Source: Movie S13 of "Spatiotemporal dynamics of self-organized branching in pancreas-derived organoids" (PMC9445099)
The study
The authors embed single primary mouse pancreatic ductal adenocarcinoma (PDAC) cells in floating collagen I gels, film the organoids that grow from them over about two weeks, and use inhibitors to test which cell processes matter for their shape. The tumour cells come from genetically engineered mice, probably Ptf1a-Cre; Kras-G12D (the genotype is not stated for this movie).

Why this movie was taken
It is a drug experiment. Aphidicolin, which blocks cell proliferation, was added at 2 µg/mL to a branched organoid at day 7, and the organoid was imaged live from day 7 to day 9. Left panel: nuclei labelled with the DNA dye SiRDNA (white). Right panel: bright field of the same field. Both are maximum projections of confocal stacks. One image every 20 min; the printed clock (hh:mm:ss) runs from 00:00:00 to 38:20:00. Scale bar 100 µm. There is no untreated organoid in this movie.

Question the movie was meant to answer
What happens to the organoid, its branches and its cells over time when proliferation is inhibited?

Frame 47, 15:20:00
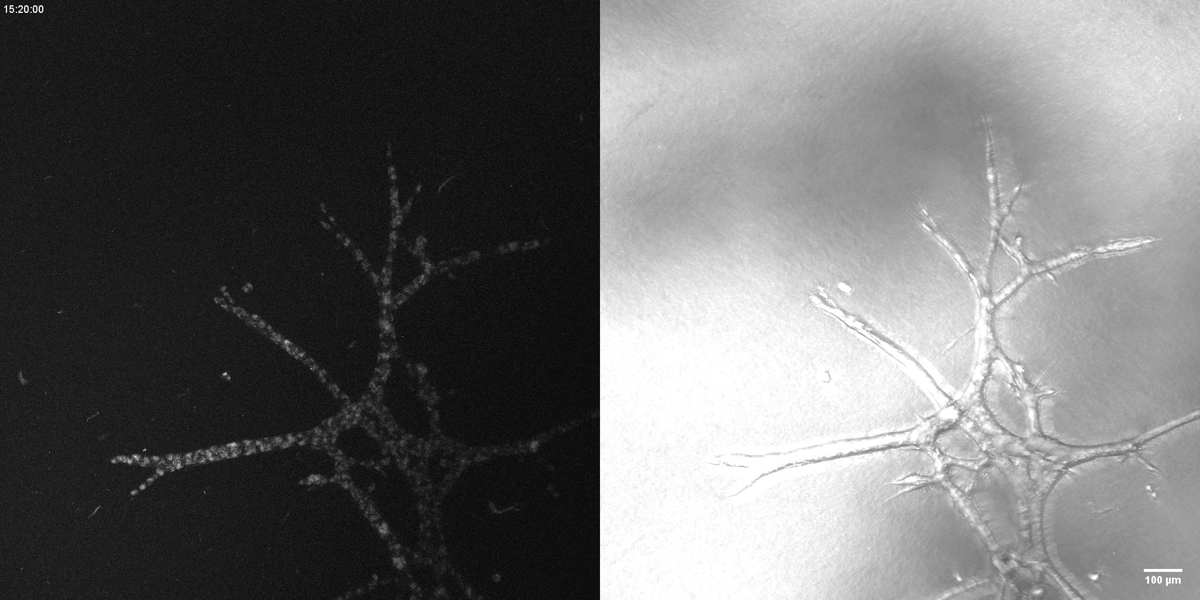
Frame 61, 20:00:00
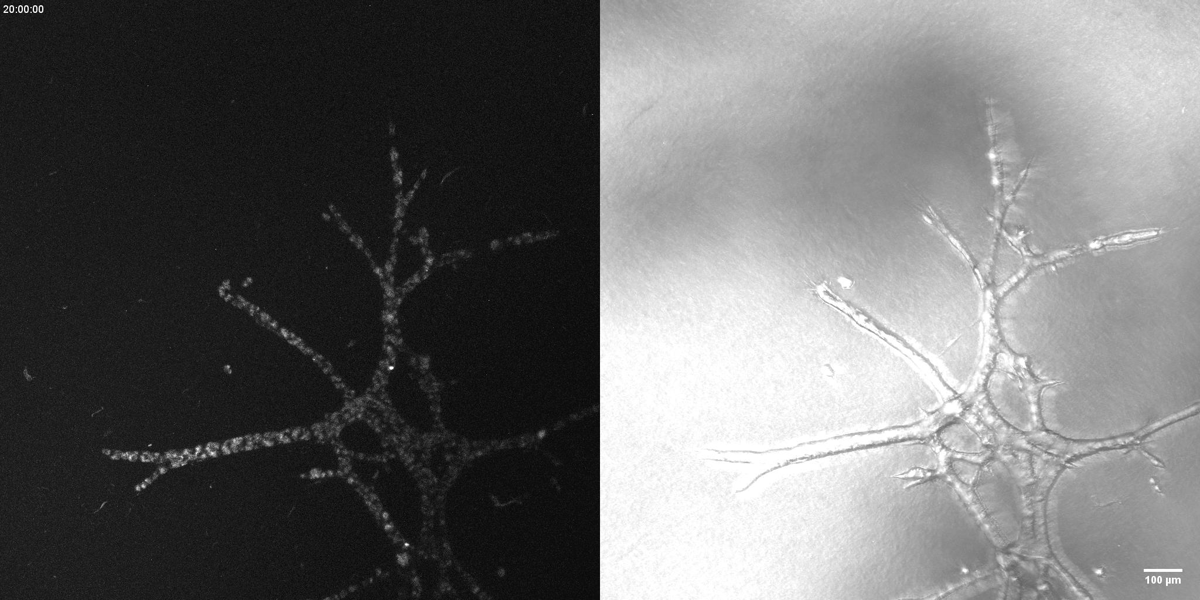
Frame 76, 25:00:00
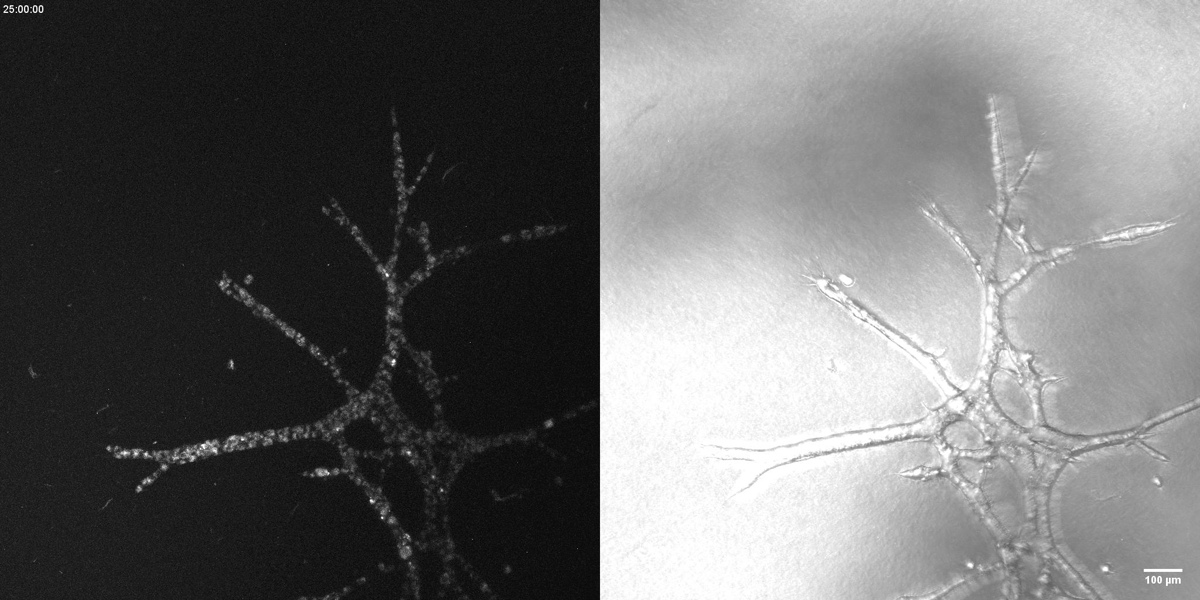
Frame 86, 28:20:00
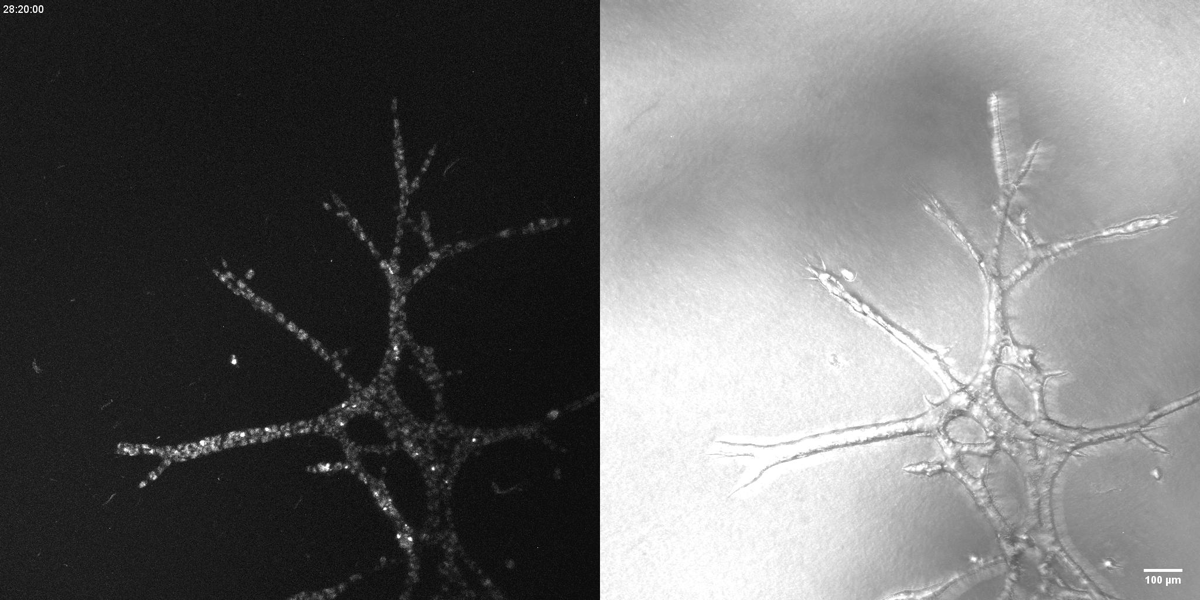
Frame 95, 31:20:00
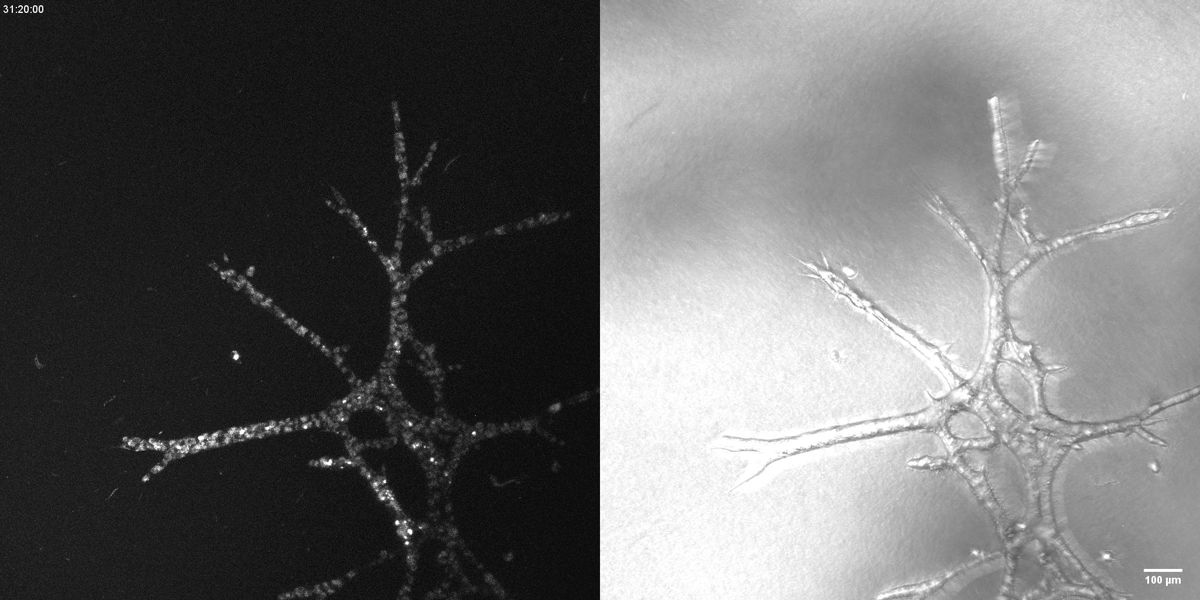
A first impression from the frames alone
The last branch to keep invading is also the one with few condensed nuclei. Seen: the diagonal branch is about as bright as much of the thick branch in several early and middle frames (for example 17 and 47), but from about frame 83 it brightens less and shows few intense compact spots, while the thick and lower branches become crowded with bright nuclei. It is also the branch that the notes record as still gaining ground to about 34:40. Inference: fate under the drug may be decided branch by branch. Its cells may cycle less, carry less replication damage, export the dye better, or simply be fewer and lie at another depth. The link is a correlation in one organoid, and the thick branch's high signal from the start makes depth a real alternative.

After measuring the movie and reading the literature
Branches that stretch brighten less than shrinking ones
In one drug-treated tumour organoid, the branch that lengthened most in the last third of the film also brightened least, but across five branches the link largely disappears when each branch's total signal is used, so stretching versus packing of cells explains it about as well as a difference in survival.

The tests that would settle this, a death marker, an S-phase label and replicate organoids, cannot be run on this movie. What follows rests on five tips of one organoid.

A pancreatic tumour organoid in collagen received aphidicolin at day 7 and was filmed for 38 hours. The first reader saw that the diagonal branch kept invading while staying fairly free of bright, condensed-looking nuclei, and asked whether fate is decided branch by branch.

The invasion part is right. Measured from its junction, the diagonal grows from 501 µm at frame 83 to 529 at frame 105 and then stops. The right-upper branch gains only about 7 µm in that time and also stops; the thick, top and upper-left branches shorten. So 2 of 5 tips gain late, the diagonal most.

The nuclear part is weaker. The diagonal brightens least of nine regions by one measure, but the right-upper branch equals it by two others, and its interval is clear only of the lower branch and core hub. It has fewer very bright nuclei than the thick branch, 0.27 against 0.68 of peaks, yet the retracting top branch has 0.21. A spot test scaled to each branch finds no shortage, though it is poor in crowded tissue. Nuclei span about four pixels, so condensation cannot be counted.

Is there a link? Over five branches and five time windows, branches that lengthen brighten more slowly (rho -0.64, p=0.017 when whole branches are permuted; -0.45, p=0.033 at another tip threshold). But the slope is near -1, what packing or spreading a fixed number of nuclei would give, and the link weakens to -0.29 (p=0.15) for total signal. Bright-nucleus fraction does not follow late length change (rho -0.2, p=0.75). Against packing as the whole story, total signal still rises least in the two late gainers, and the thick branch gains 41% in signal while shortening 6%.

The untreated organoid in Movie S4, older by four days, also brightens unevenly but shows no such relation (rho +0.11, or -0.28 without a saturated branch). Its branches show that brightening alone need not mean damage. The dye family can itself damage DNA.

The authors already describe branches that advance under the drug, thin and rupture, and report cell death; Fig. S6h appears to show the right-upper branch here, and Fig. S5g shows tips both advancing and retracting. They do not compare nuclei between branches. I conclude that the late invader is real, the survival link is not supported, and interest is low.

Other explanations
1. Coincidence (about 30%): branch-dependent dye access, depth and local death happen to line up. For: untreated S4 branches brighten 1.5 to 3.6 fold with no relation to length; only one organoid. Against: the branch-permutation test above.
2. Branch-by-branch fate, less damage or death allowing longer invasion (about 12%). For: both late gainers have the lowest integrated growth; lower branch and stub fill with compact spots. Against: fraction of bright nuclei against late length change gives rho -0.2, p=0.75; top retracts with 0.21, below the diagonal's 0.27; lower branch and stub have no measured tip advance. Direction of cause open.
3. Changing depth or focus (about 5%). Static depth cancels in ratios; diagonal sharpness is steady (0.247 to 0.235, frames 83-116). Slow tilt not excluded.
4. Dye export or fewer S-phase cells (about 3%): untestable here.

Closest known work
PMC9445099 (source, opened): nearest. Same movie; unequal branch fate, continued advance with thinning, and cell death are reported. Left over as new: only the within-organoid association between a branch's length change and its nuclear brightening, which packing can explain.
PMC12176653 (opened at keyword passages): branched PDAC organoids; treatment response differs between phenotypes and subclones; the passages read do not compare branches of one organoid.
PMC5962532 (opened): SiR-Hoechst causes DNA damage responses and G2 delay, and verapamil is used for even staining; flat cell lines.
Abstracts only: PMC10509460 (SiR-DNA damage), PMC8115695 and PMC10903482 (collective motion and collagen plasticity in mammary branches).

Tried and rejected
First automatic tips failed early. Hand tips made the right-upper branch seem to advance to the end and misplaced upper-left; replaced by a check. A first panel test with hand lines gave rho -0.73 (p=0.00004, treating 25 windows as independent): rejected, because tip errors shift both length and brightness mask and the windows are repeats; a check used automatic lengths, wide masks and branch permutation. End-point tests on hand lengths: rho -0.5, p=0.39 and -0.7, p=0.19, n=5. Cumulative drift differed between channels. First smoothing was broken by dark frames. Fixed 120-level and gain-free spot tests disagree; neither counts dying cells. S4 stub is saturated. S3 and S12 were not traced by branch. Searches on dye efflux and proliferation-independent branching found nothing closer.

